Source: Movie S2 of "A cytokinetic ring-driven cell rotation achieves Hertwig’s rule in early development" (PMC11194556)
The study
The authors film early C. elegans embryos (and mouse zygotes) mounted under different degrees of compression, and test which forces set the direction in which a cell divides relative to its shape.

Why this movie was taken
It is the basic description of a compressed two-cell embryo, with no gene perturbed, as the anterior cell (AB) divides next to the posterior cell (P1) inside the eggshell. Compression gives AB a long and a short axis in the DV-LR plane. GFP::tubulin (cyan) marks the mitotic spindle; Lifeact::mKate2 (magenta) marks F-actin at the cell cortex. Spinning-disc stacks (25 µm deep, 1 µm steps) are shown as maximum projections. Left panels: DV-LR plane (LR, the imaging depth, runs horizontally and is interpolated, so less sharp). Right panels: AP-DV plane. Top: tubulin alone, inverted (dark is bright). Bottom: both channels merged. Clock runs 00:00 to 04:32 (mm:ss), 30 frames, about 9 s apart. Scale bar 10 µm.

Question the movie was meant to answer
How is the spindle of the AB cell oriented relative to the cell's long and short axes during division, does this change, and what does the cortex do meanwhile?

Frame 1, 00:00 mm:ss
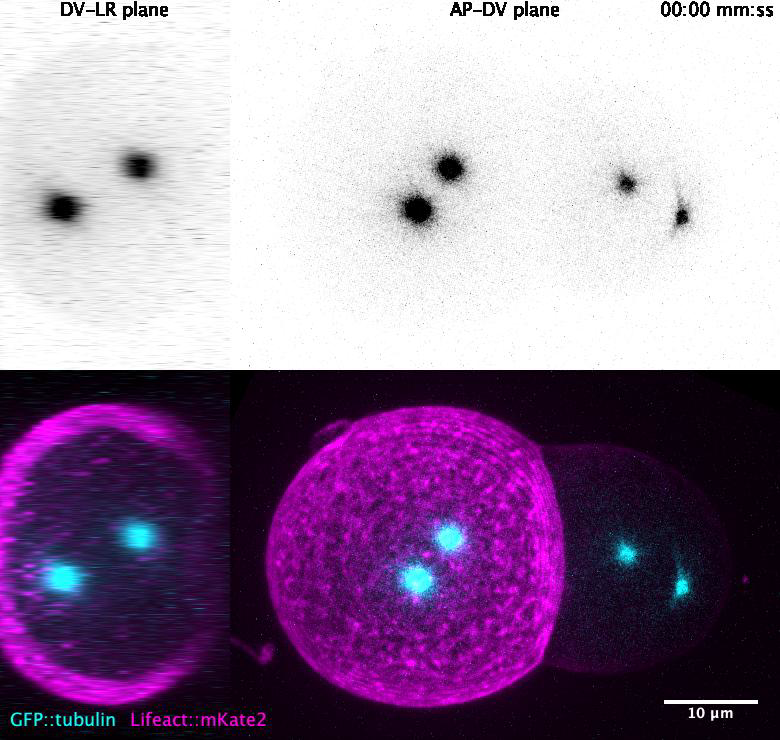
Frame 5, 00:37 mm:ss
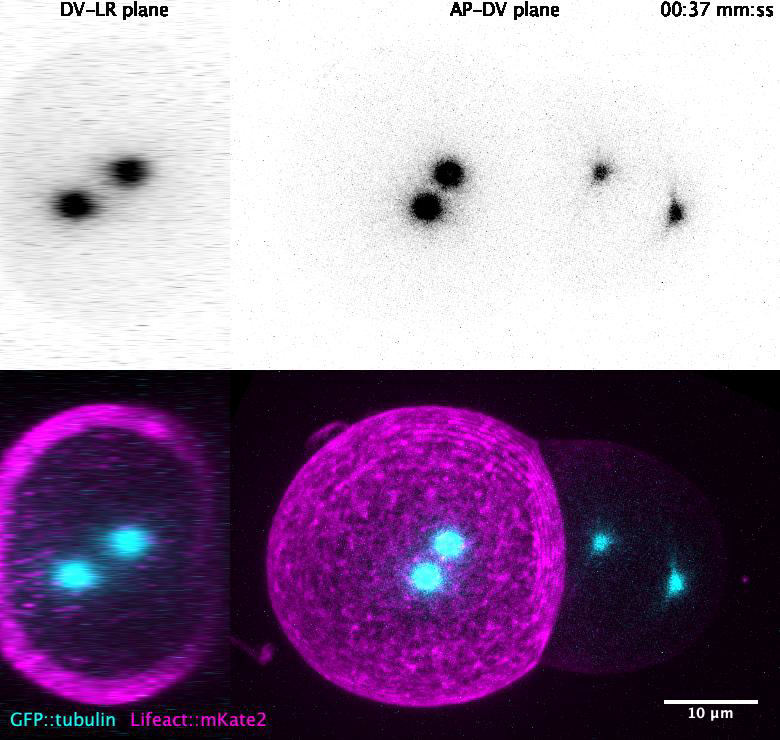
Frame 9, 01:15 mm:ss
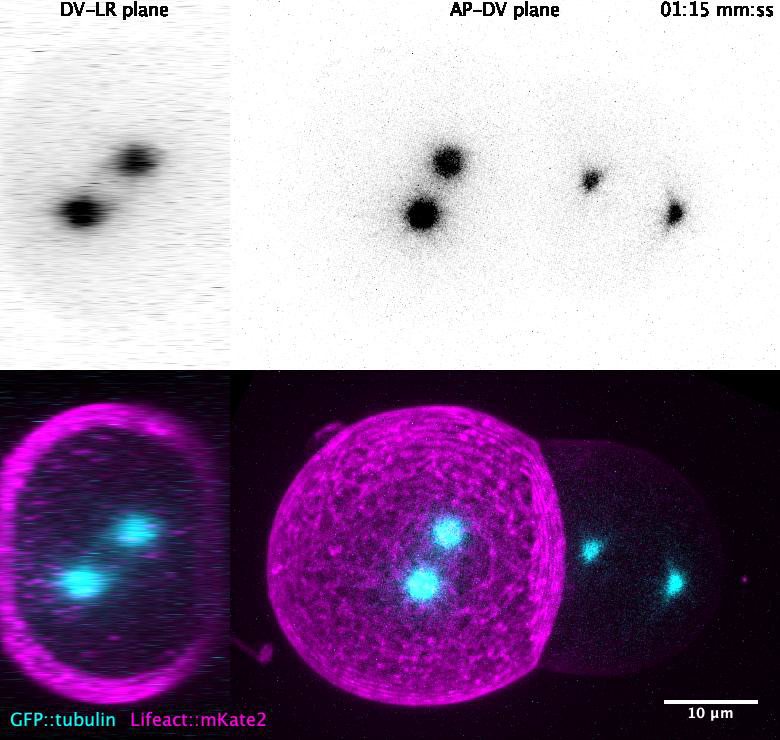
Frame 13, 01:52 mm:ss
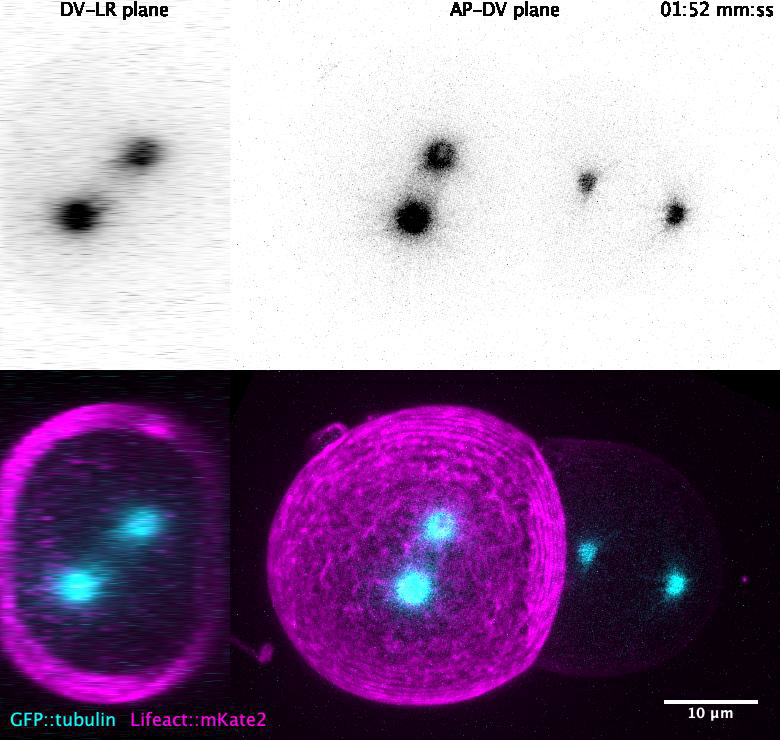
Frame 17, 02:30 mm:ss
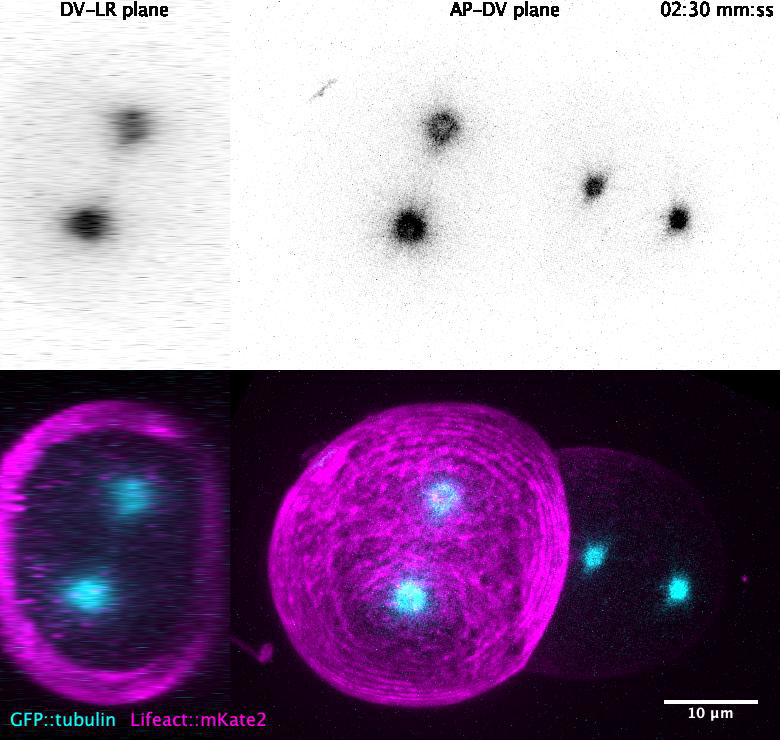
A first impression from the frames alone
The first 'turn' may be one-directional lengthening rather than rotation, unlike the second. Seen: between about 00:37 and 01:52 the axis goes from about 30° to 45°. The LR spacing of the poles stays constant or grows slightly while DV spacing nearly doubles. In the later phase (about 02:02-02:58) LR spacing collapses to roughly a third while DV spacing grows. Inference: only the second phase must involve the poles being moved back along LR. The first could be lengthening steered along DV by limited LR room or stronger DV-directed astral pulling, with little true torque. This gives a mechanical reason for the stall near 45° and for two separable drivers.

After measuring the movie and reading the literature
Early spindle turn occurs before the cell rotates
In this one squeezed worm embryo the spindle first tilts by about 12 degrees while the cell surface is still, and only afterwards does the surface move along with the spindle in the larger rotation that the paper describes.

The reader saw a real difference between two phases of spindle turning in one compressed AB cell. Between frames 5 and 13 the poles separate from 3.5 to 6.4 µm along DV but only from 5.6 to 6.6 µm along LR, and the spindle goes from 32 to 44 degrees. Between frames 14 and 20 LR spacing falls to a third while DV grows to 12.3 µm. The changes are well above jitter.

The explanation offered fits less well. Lengthening along a spindle's own axis does not change its angle; if the angle changes, the poles have moved sideways in opposite directions. They did, by 1.46 µm in the first window against 6.22 µm in the second. Nor is the first window one movement: nearly all the turn occurs in frames 5-9, and in frames 9-13 the spindle lengthens along its tilted axis with the angle flat. The pause near 45 degrees is thus lengthening without turning. A wall in the LR direction is unlikely, as LR spacing was 8.1 µm at frame 1, rises again during the pause, and reaches 12 µm in the myosin mutant S8.

The more telling contrast is in the cortex. F-actin texture on the AB surface moves 0.3 µm in total by frame 10, while the spindle makes its first turn. It starts to slide at frames 11-13, then runs at up to 2.5 µm per frame with the second turn. In the only other movie with an actin channel, uncompressed S1, the spindle also shifts while the cortex is still, though with smaller in-plane turns; its cortex later slides as well, so sliding alone does not prove rigid rotation.

The paper makes this distinction. Its t_begin image for the embryo matches frame 12, so the first turn lies before its rotation window, in a period it describes by LIN-5-dependent pole fluctuation and a random metaphase angle. It finds that pulling favours the short axis, against the DV-directed pulling proposed here. In the one like-for-like control, S4, the spindle first turns 19 degrees away from the long axis. Steering by elongation in limited space is also an old proposal, argued against for the later skew.

Some evidence goes against plain wobble: the early drift is steady, and this embryo's pole variance is at or below the control range. Without a chromosome marker or LIN-5 removal in an oblique spindle, the cause of the first turn is untested. What stands is that, in this embryo, the two turns differ in kind; the proposed mechanism for the first is not supported.

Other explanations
1. Lengthening steered to DV by limited LR room (about 10%). For: frames 5-9 add only DV; the paper invokes lack of short-axis room in opto-lin-5; nmy-2(ts) (Fig. S4C). Against: LR spacing was 8.1 µm at frame 1 and grows in frames 9-13 when the spindle is longer; poles at frame 13 are about 8-9 µm from the panel edges; S8 reaches 12 µm along LR. Length added along the axis cannot change the angle, and the poles moved 1.46 µm across it, so the 'little true torque' inference fails.
2. Stronger DV-directed astral pulling (about 5%). Against: in the paper more LIN-5 gives short-axis and less gives long-axis alignment (model Fig. 4B).
3. Cytoplasmic length-dependent pulling or pushing towards the long axis (about 10%). Not excluded; fits the steady drift. S4 goes the other way.
4. Weak early ring-driven rotation (about 4%). Against: cortex still in frames 5-10. For: Fig. 3B mean velocity is not zero before onset.
5. Tracking or axial-blur artefact (about 1%): DV agrees in two panels and changes far exceed jitter.

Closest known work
PMC11194556 (source, opened): same embryo; separates LIN-5-dependent pre-rotation pole movement from ring-driven whole-cell rotation, and finds pulling favours the short axis. Left over: the along/across decomposition, and the timing of the still cortex against the first turn, in one embryo.
PMC7394549 (opened at passages): states the hypothesis that spindle elongation in limited space causes AB spindle skew (attributed there to Hennig 1992) and argues for chiral actomyosin flows, since skew rates change without a change in elongation rate. Same idea and cell, but the later AP-DV skew, not DV-LR alignment.
PMC5071606 (seen in a check, not opened): spindle position in the one-cell embryo.

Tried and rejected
LR spacing fixed throughout the first window: no, flat in 5-9 and rising in 9-13. Limit from LR room: not supported. Cell turning in the first phase: no (a check was capped at 1.7 µm and rerun). Projection error: 3D turn in frames 5-13 is 12 deg, like the 2D turn.
Strong wobble as the sole reason: weakened, since this embryo's pole variance is low. Cortical shift as a signature unique to compressed cells: no, S1 shows it too.
Tracking failures: S4 and S8 first tracks confused parts of one pole, redone; main movie after frame 26 unused; S1 from frame 31 unused; S9 frame 5 (opto-lin-5) and frames 14-16 (double) failed and were read by eye. Four searches found no closer elongation-steering result.

